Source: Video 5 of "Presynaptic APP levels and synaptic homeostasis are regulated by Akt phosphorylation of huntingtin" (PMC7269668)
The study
The authors study how HTT, a scaffold protein that works with molecular motors, and its phosphorylation at serine 421 by the kinase Akt relate to APP transport and synapses, using mouse cortical neurons in microfluidic chambers, mice and cell lines.

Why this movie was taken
To watch APP insertion into the plasma membrane. COS-1 cells were co-transfected with APP-SEP (super-ecliptic pHluorin on the N-terminal part of APP) and full-length HTT. Left, labelled WT: pARIS HTT, wild type. Right, labelled HTTSA: pARIS HTT with S421A, which cannot be phosphorylated at that site. SEP is pH-sensitive: dim in acidic vesicles, bright when exposed to neutral medium. TIRF microscopy shows only fluorescence close to the coverslip. The colours appear to be a false-colour intensity scale (blue low, yellow high; the scale is not explained in the paper). Imaged live the day after transfection at 5 Hz; the printed clock runs 0.0 to 20.0 s. Scale bar 20 µm.

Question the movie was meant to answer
Does the HTT version expressed make any difference to APP exocytosis events at the cell surface?

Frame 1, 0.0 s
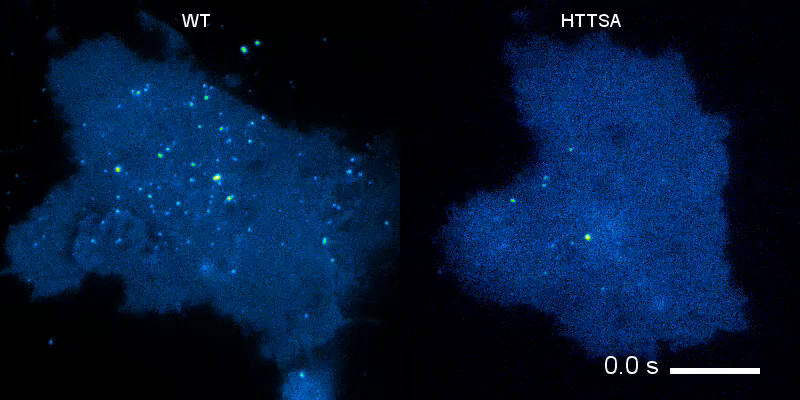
These COS-1 cells make APP, a transmembrane protein that travels from the Golgi in carrier vesicles, moved by motors along microtubules, until the carriers fuse with the plasma membrane. HTT, not itself visible here, scaffolds motors on such vesicles; in neurons, Akt phosphorylation at S421 is known to favour kinesin-driven outward transport. The SA mutant cannot be phosphorylated there, so the comparison asks whether this site affects APP delivery to the surface. SEP faces the vesicle lumen, where acid quenches it; fusion opens the lumen to neutral medium, so a delivery should appear as a sudden local flash that fades as APP spreads into the membrane.

Both cells already carry APP on their adherent surface, since a diffuse SEP signal fills each footprint. The WT cell also has dozens of bright puncta, many in its central and upper parts, whereas the HTTSA cell has only about ten, one of them much brighter than the rest. A single frame cannot identify these puncta: some may be fusing vesicles, others APP clustered in the membrane, perhaps at endocytic sites, or weakly acidic compartments near the coverslip. The difference in number is therefore not yet a difference in exocytosis, and it could reflect different APP-SEP expression between two individual cells.

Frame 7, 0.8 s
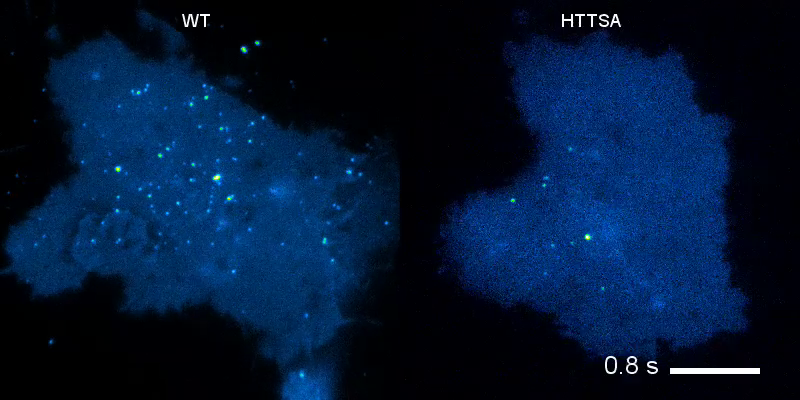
The WT cell delivers APP to its surface several times within half a second. Between its brightest puncta and its far edge, where the membrane was uniform at 0.2 s, an elongated APP-SEP source with a brighter end appears at 0.4 s; by 0.8 s a core about 1 µm across sits in a halo several micrometres wide. A sudden rise followed by outward spread fits a carrier fusing, its SEP losing the acid quench as APP moves into the plasma membrane. The elongated start suggests a tubular carrier or two adjacent fusions. At 0.8 s a compact flash appears in the broad lobe away from the puncta. Weaker flashes at the tapered tip at 0.4 s and beside a central punctum at 0.8 s are probably smaller deliveries. A soft patch near the lower margin, bright at 0.0 s, decays through 0.8 s, as an earlier delivery would.

Most bright puncta in both cells keep their place and brightness, so they are more likely stable APP clusters or docked compartments than fusions in progress.

The HTTSA cell makes no delivery. The faint haze beside its uppermost punctum is there from the first frame, so it is not a new fusion. Under a second in one cell each cannot establish a difference in rate.

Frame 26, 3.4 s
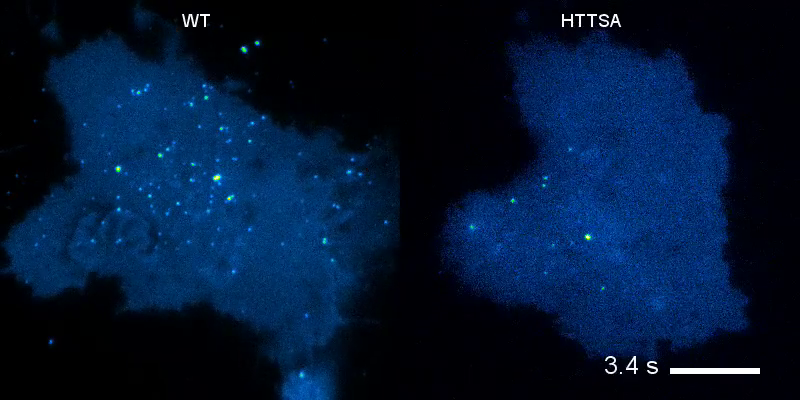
Both cells deliver APP in this interval, with different profiles. In the HTTSA cell, near the margin of its rounded side lobe, the membrane is uniform at 2.6 s and a compact bright APP-SEP spot stands there at 2.8 s. It loses about a quarter of its brightness by 3.4 s but hardly widens. The jump fits a carrier whose lumen has become neutral as a fusion pore opens; the delay in spreading suggests that APP is slow to leave. A vesicle moving into the TIRF field could also appear suddenly, but an acidic one should stay dim.

The WT cell makes briefer, softer deliveries. A patch rises in its broad lobe at 1.8 s and is gone by 2.2 s; another, about 4 µm from its brightest punctum, rises at 2.4 s, is wider and fainter at 2.6 s and lost by 2.8 s. There APP probably enters the membrane within a frame or two. Its elongated source from 0.4 s keeps a core until 1.2 s, then melts away by about 2 s.

The haze beside the HTTSA cell's uppermost punctum persists and changes shape, so it is probably a compartment near the membrane. An HTTSA cell can thus insert APP, although endogenous HTT may help.

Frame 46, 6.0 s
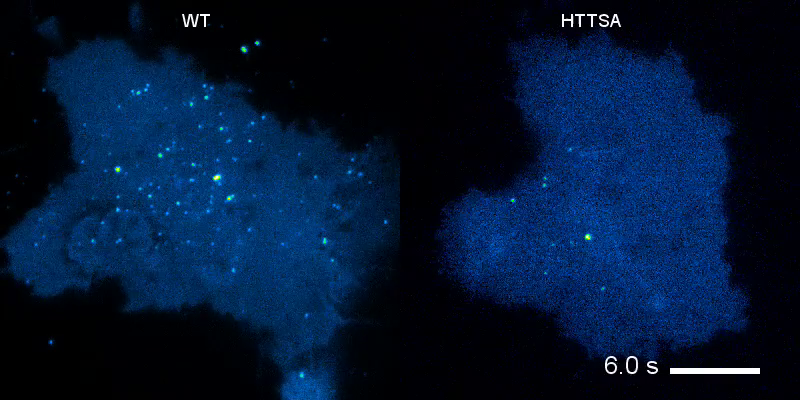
The HTTSA cell now empties APP from the spot in its side lobe. The compact core still stands at 3.6 s, opens into a patch about 3-4 µm across by 3.8-4.0 s, and is almost lost in the surrounding membrane by 4.4 s. This supports fusion: a point source of unquenched APP-SEP held for about a second, then released to diffuse in the plasma membrane.

A second spot appears nearby in the same lobe at 3.6 s and fades over about two seconds without widening. It may be a fusion that releases APP slowly or closes again, but a weakly acidic vesicle that approaches and leaves the coverslip is also possible.

The WT cell also probably receives APP, at 5.0 s, in the dimmer membrane along its far edge, which may belong to an overlapping neighbour. The patch is already broad when it appears, about doubles the local SEP signal, and mostly fades by 6.0 s. The initial point stage was either too brief for 0.2 s sampling or lay deeper in the TIRF field.

Haze beside the HTTSA cell's uppermost punctum is still present and changing shape, as a compartment near the membrane would. Events are too few to compare rates.

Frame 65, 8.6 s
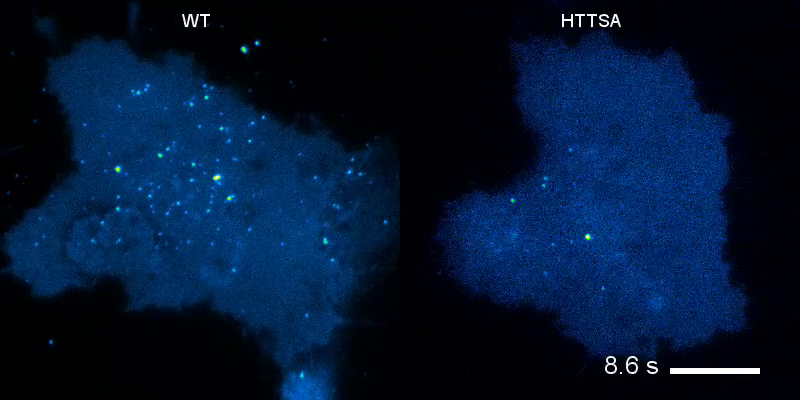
The HTTSA cell makes a small delivery of APP at the end of a quiet spell. Where its side lobe joins the cell body, a faint compact APP-SEP spot appears at 8.4 s on membrane that was uniform at 8.2 s, and at 8.6 s it sits in a halo about 2 µm across. A point that widens within one frame fits a carrier fusing and letting its APP go quickly; its weak signal suggests a carrier with little APP.

The WT cell makes no clear delivery. In the brighter cell at its foot, only partly in view, a patch flares at 7.2 s, spreads and fades over about a second, which is probably a fusion in that neighbour.

Most puncta in both cells, including the brightest in each, hold their place and much of their brightness, far longer than delivered APP takes to disperse. That supports clusters or compartments close to the membrane. The HTTSA cell's soft patch near its lower margin and the haze beside its uppermost punctum also persist, so a diffuse look alone does not identify fusion.

One weak event between two cells in 2.6 s shows only that deliveries are sporadic; it says nothing about an S421A effect.

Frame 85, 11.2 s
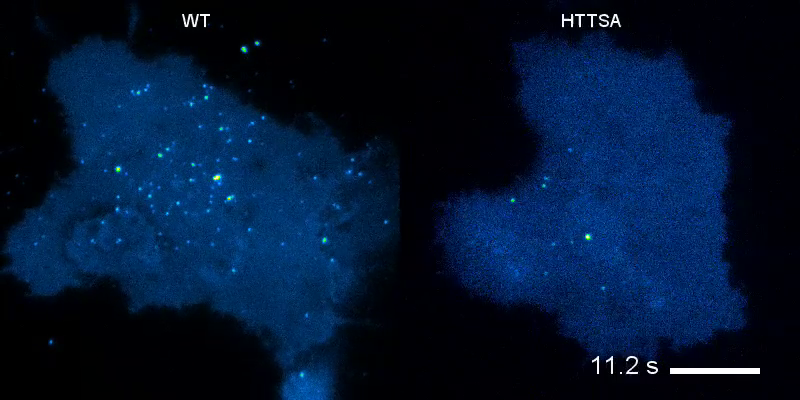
The HTTSA cell delivers APP again in its side lobe. The faint halo of 8.6 s sinks into the membrane by about 9.2 s, as expected after a small fusion. Near the lobe's lower margin the membrane is uniform at 9.4 s, and a slightly elongated APP-SEP spot stands there at 9.6 s. By 10.2 s a soft halo surrounds it, by 10.6 s the core is down to about half, and at 11.2 s a weak core remains in a broad haze. Spot, halo and fade in order support a carrier fusing and its unquenched APP diffusing away. The elongated start could mean a tubular carrier or two fusions side by side.

The lobe's repeated events point to a favoured fusion region. In HeLa cells, secretory carriers follow microtubules to exocytic hotspots beside focal adhesions (PMC6605799); whether adhesions lie here is unknown.

The WT cell probably makes one brief delivery: a compact flash at 11.0 s, near its concave margin and about 7 µm from a bright punctum, is almost gone at 11.2 s. Its puncta are otherwise stable. An HTTSA cell therefore repeats exocytosis, but these counts cannot establish relative rates.

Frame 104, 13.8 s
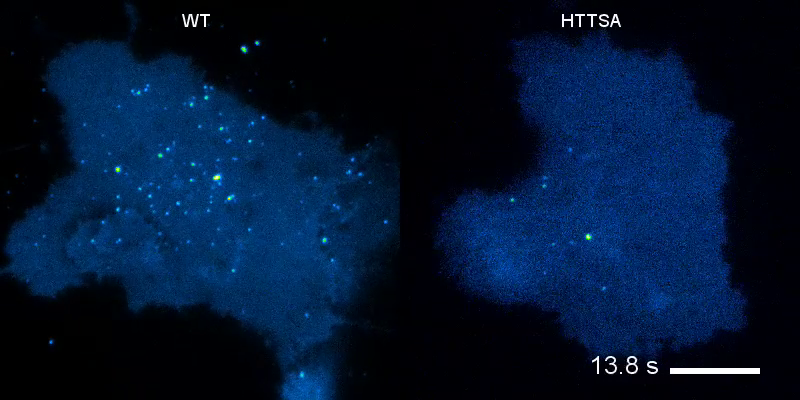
The HTTSA cell delivers APP a further time in its side lobe, about 4-5 µm from the delivery that was fading at 11.2 s. That earlier haze has largely sunk into the membrane by 12.0 s. At 12.6 s a bright APP-SEP spot stands there with a soft streak already reaching toward the cell interior. By 13.0 s the halo is rounder, by 13.4 s the core is nearly gone, and by 13.6 s a weakening haze about 4-5 µm across remains. The lopsided start could come from a tubular carrier emptying from one end, or from two closely timed fusions, before diffusion evens out the APP.

This repeat strengthens the idea of a favoured fusion region, though its cause remains a guess. The haze beside the uppermost punctum persists and slowly weakens, unlike a fusion.

The WT cell shows no clear delivery; a faint spot among its puncta near 12 s is close to noise. Its membrane is active in another way: the rounded, folded area in its tapered side is losing its folds and gaining a feathery edge, probably through ruffling or a change in its distance from the coverslip. One cell of each cannot show an S421A effect.

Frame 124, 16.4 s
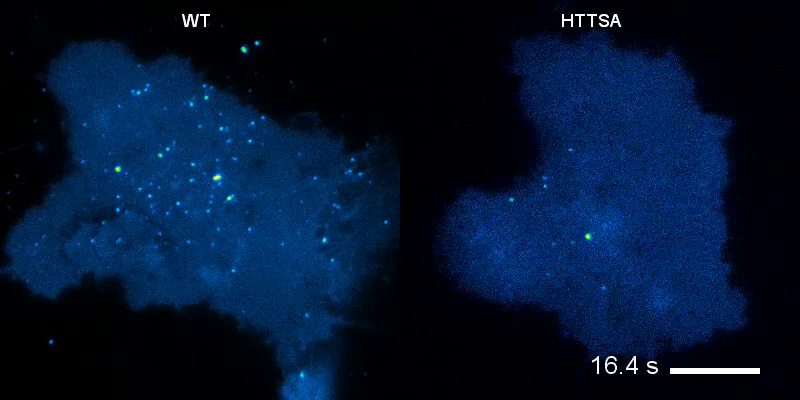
Both cells now deliver APP in quick succession. In the HTTSA cell, a carrier fuses about 5 µm from the brightest punctum: the membrane there has no spot at 14.2 s, and a compact APP-SEP spot stands there at 14.4 s. A halo widens around it while the core fades slowly, to about half by 15.8 s, and only a broad haze remains at 16.4 s, so APP seems to leave this source gradually. The neighbouring punctum barely changes and is a separate, stable structure. This central fusion shows that delivery is not confined to the side lobe.

The WT cell delivers at least twice, probably three times. A small spot near its lower margin appears at 14.6 s and fades by about 15.2 s. Some 10 µm along that margin, a faint elongated source at 15.0 s brightens sharply at 15.2 s, is broad at 15.4 s and has lost half its signal by 15.8 s. It lies within 2 µm of the patch that was fading at the start, so that area has probably received APP before. Another source appears in the broad lobe at 16.0 s, elongated at first, then brighter with a halo at 16.2 s and diffuse at 16.4 s. Deliveries remain too sporadic to judge an S421A effect.

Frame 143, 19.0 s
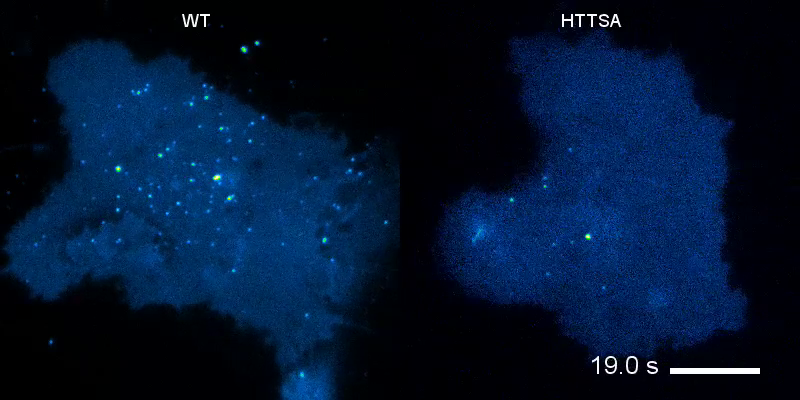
The HTTSA cell delivers APP from what is probably a long tubular carrier. Its side lobe shows no such structure at 17.8 s, yet at 18.0 s a curved APP-SEP streak about 3-4 µm long is lit along its whole length. By 18.6 s a halo surrounds it, strongest at the end toward the cell interior, and at 19.0 s the streak is fainter within a broader haze. Once a fusion pore opens, protons can escape quickly and unquench SEP along the whole tubule, whereas APP must drain more slowly through the membrane at the opening, probably near that inner end. This favours a tubule over several fusions in a row. The return to the side lobe keeps it the commonest delivery site seen in this cell.

The WT cell makes a clear delivery of its own, about 4 µm from its brightest punctum and about 1 µm from the site that flashed at 2.4 s. A compact spot appears at 18.2 s, holds its brightness through 18.6 s, gains a halo at 18.8 s and is half as bright and wider at 19.0 s. The pause before spreading suggests a narrow fusion pore, or a docked compartment of near-neutral pH that fuses at 18.8 s.

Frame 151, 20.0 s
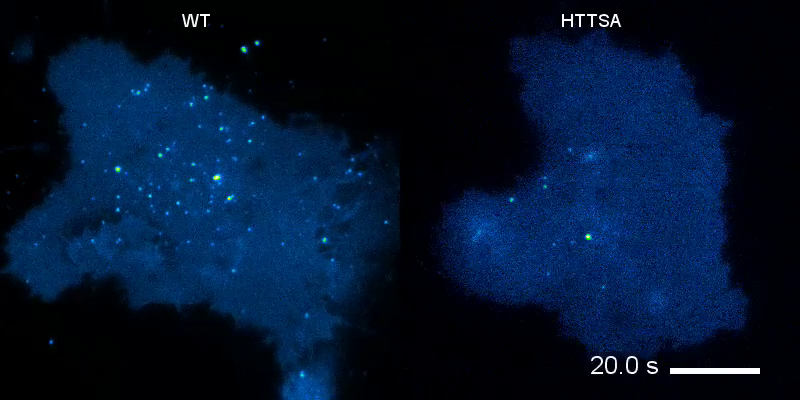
The HTTSA cell delivers APP at a third region as the recording ends. Beside its uppermost punctum the membrane shows no spot at 19.6 s. A small APP-SEP spot stands there at 19.8 s, and by 20.0 s it is brighter inside a soft halo, as expected when a carrier fuses and its APP begins to spread. The fade falls outside the movie. It lies where the persistent haze had been; that haze changed too slowly to be a series of fusions but might have been a compartment supplying this one. In the side lobe, the streak dims within a widening haze but is still visible at 20.0 s, two seconds after it appeared, which fits slow drainage from a tubule.

In the WT cell, the halo near the brightest punctum fades by about 19.6 s, completing that delivery. At 19.6 s a small spot appears in the dim membrane at the cell's far edge, within 2 µm of the 5.0 s patch, and is already weaker at 20.0 s, possibly another delivery.

Over 20 s both cells delivered APP repeatedly, with similar numbers of clear events, so this pair gives no sign of an S421A effect on rate; that needs counts from many cells.

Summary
APP travels in acidic carriers, which dim lumenal SEP. Fusion with the plasma membrane opens the lumen to neutral medium, so SEP brightens before APP diffuses away. Both COS-1 cells delivered APP repeatedly. The WT cell had clear deliveries at 0.4, 0.8, 2.4, 5.0, 15.2, 16.0 and 18.2 s, about five weaker ones (0.4, 0.8, 1.8, 11.0 and 14.6 s), a patch already fading at the start and an unfinished spot at 19.6 s. Those at 5.0 and 19.6 s lie in dim edge membrane that may belong to a neighbour. The HTTSA cell had clear deliveries in its side lobe at 2.8, 8.4, 9.6, 12.6 and 18.0 s and near its brightest punctum at 14.4 s; a side-lobe spot at 3.6 s never spread, and a delivery at 19.8 s was cut off by the end. WT flashes mostly faded to half within 0.2-0.8 s, whereas several HTTSA sources kept a core for a second or more. Most bright puncta stayed in place throughout, so they probably mark APP clusters or compartments near the membrane. The HTTSA membrane dims by about a fifth, probably through bleaching.

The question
The movie answers only partly. A cell expressing S421A HTT can still deliver APP, although endogenous HTT, which COS-1 cells should also contain, may contribute. About seven clear WT events in roughly 4,100 µm² of membrane and six HTTSA events in roughly 3,250 µm² give similar rates, near two per 1,000 µm² in 20 s. The WT count rises more if weak flashes are included, but the HTTSA image is about twice as noisy and would hide such flashes. I therefore see no sign that S421A changes exocytosis frequency, but one cell of each cannot exclude a moderate change. The panels appear to be scaled differently, so neither their brightness nor their numbers of puncta compare APP at the surface. Rates need blind counts across many cells, normalised to area and APP-SEP level.

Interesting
1. Deliveries cluster in both cells. Five of the HTTSA cell's six clear events fall in a side lobe covering about 13% of its footprint, and three pairs of WT events lie within 2 µm of each other, more than random placement predicts (p about 0.002). The clustering is measured, though the lobe was chosen after the fact; its cause is a guess. Secretion hotspots beside focal adhesions are known in HeLa cells (PMC6605799). Test with paxillin and microtubule markers, nocodazole and spatial statistics on many cells.

2. Brightening and spreading can separate. The HTTSA spot at 2.8 s stayed compact for about 0.8 s and the WT spot at 18.2 s for about 0.6 s before a halo formed, and the HTTSA streak at 18.0 s was lit end to end at once, then drained for two seconds. Narrow pores and tubular carriers would explain this, but docked near-neutral vesicles could too. Models for other cargoes separate release rate from diffusion (PMC5525284); faster TIRF and acid-wash pulses would test it here. Whether slower release relates to S421A is unknown.

3. The WT cell's tapered side is remodelled: an area that stays rounded and folded until about 8-10 s becomes a feathery sheet beside a darker gap that widens from about 14 s. The ventral membrane may be ruffling or changing its distance from the coverslip, or another cell may overlap. The change is clear, its cause uncertain. Test with a membrane dye, an actin marker and interference reflection microscopy.

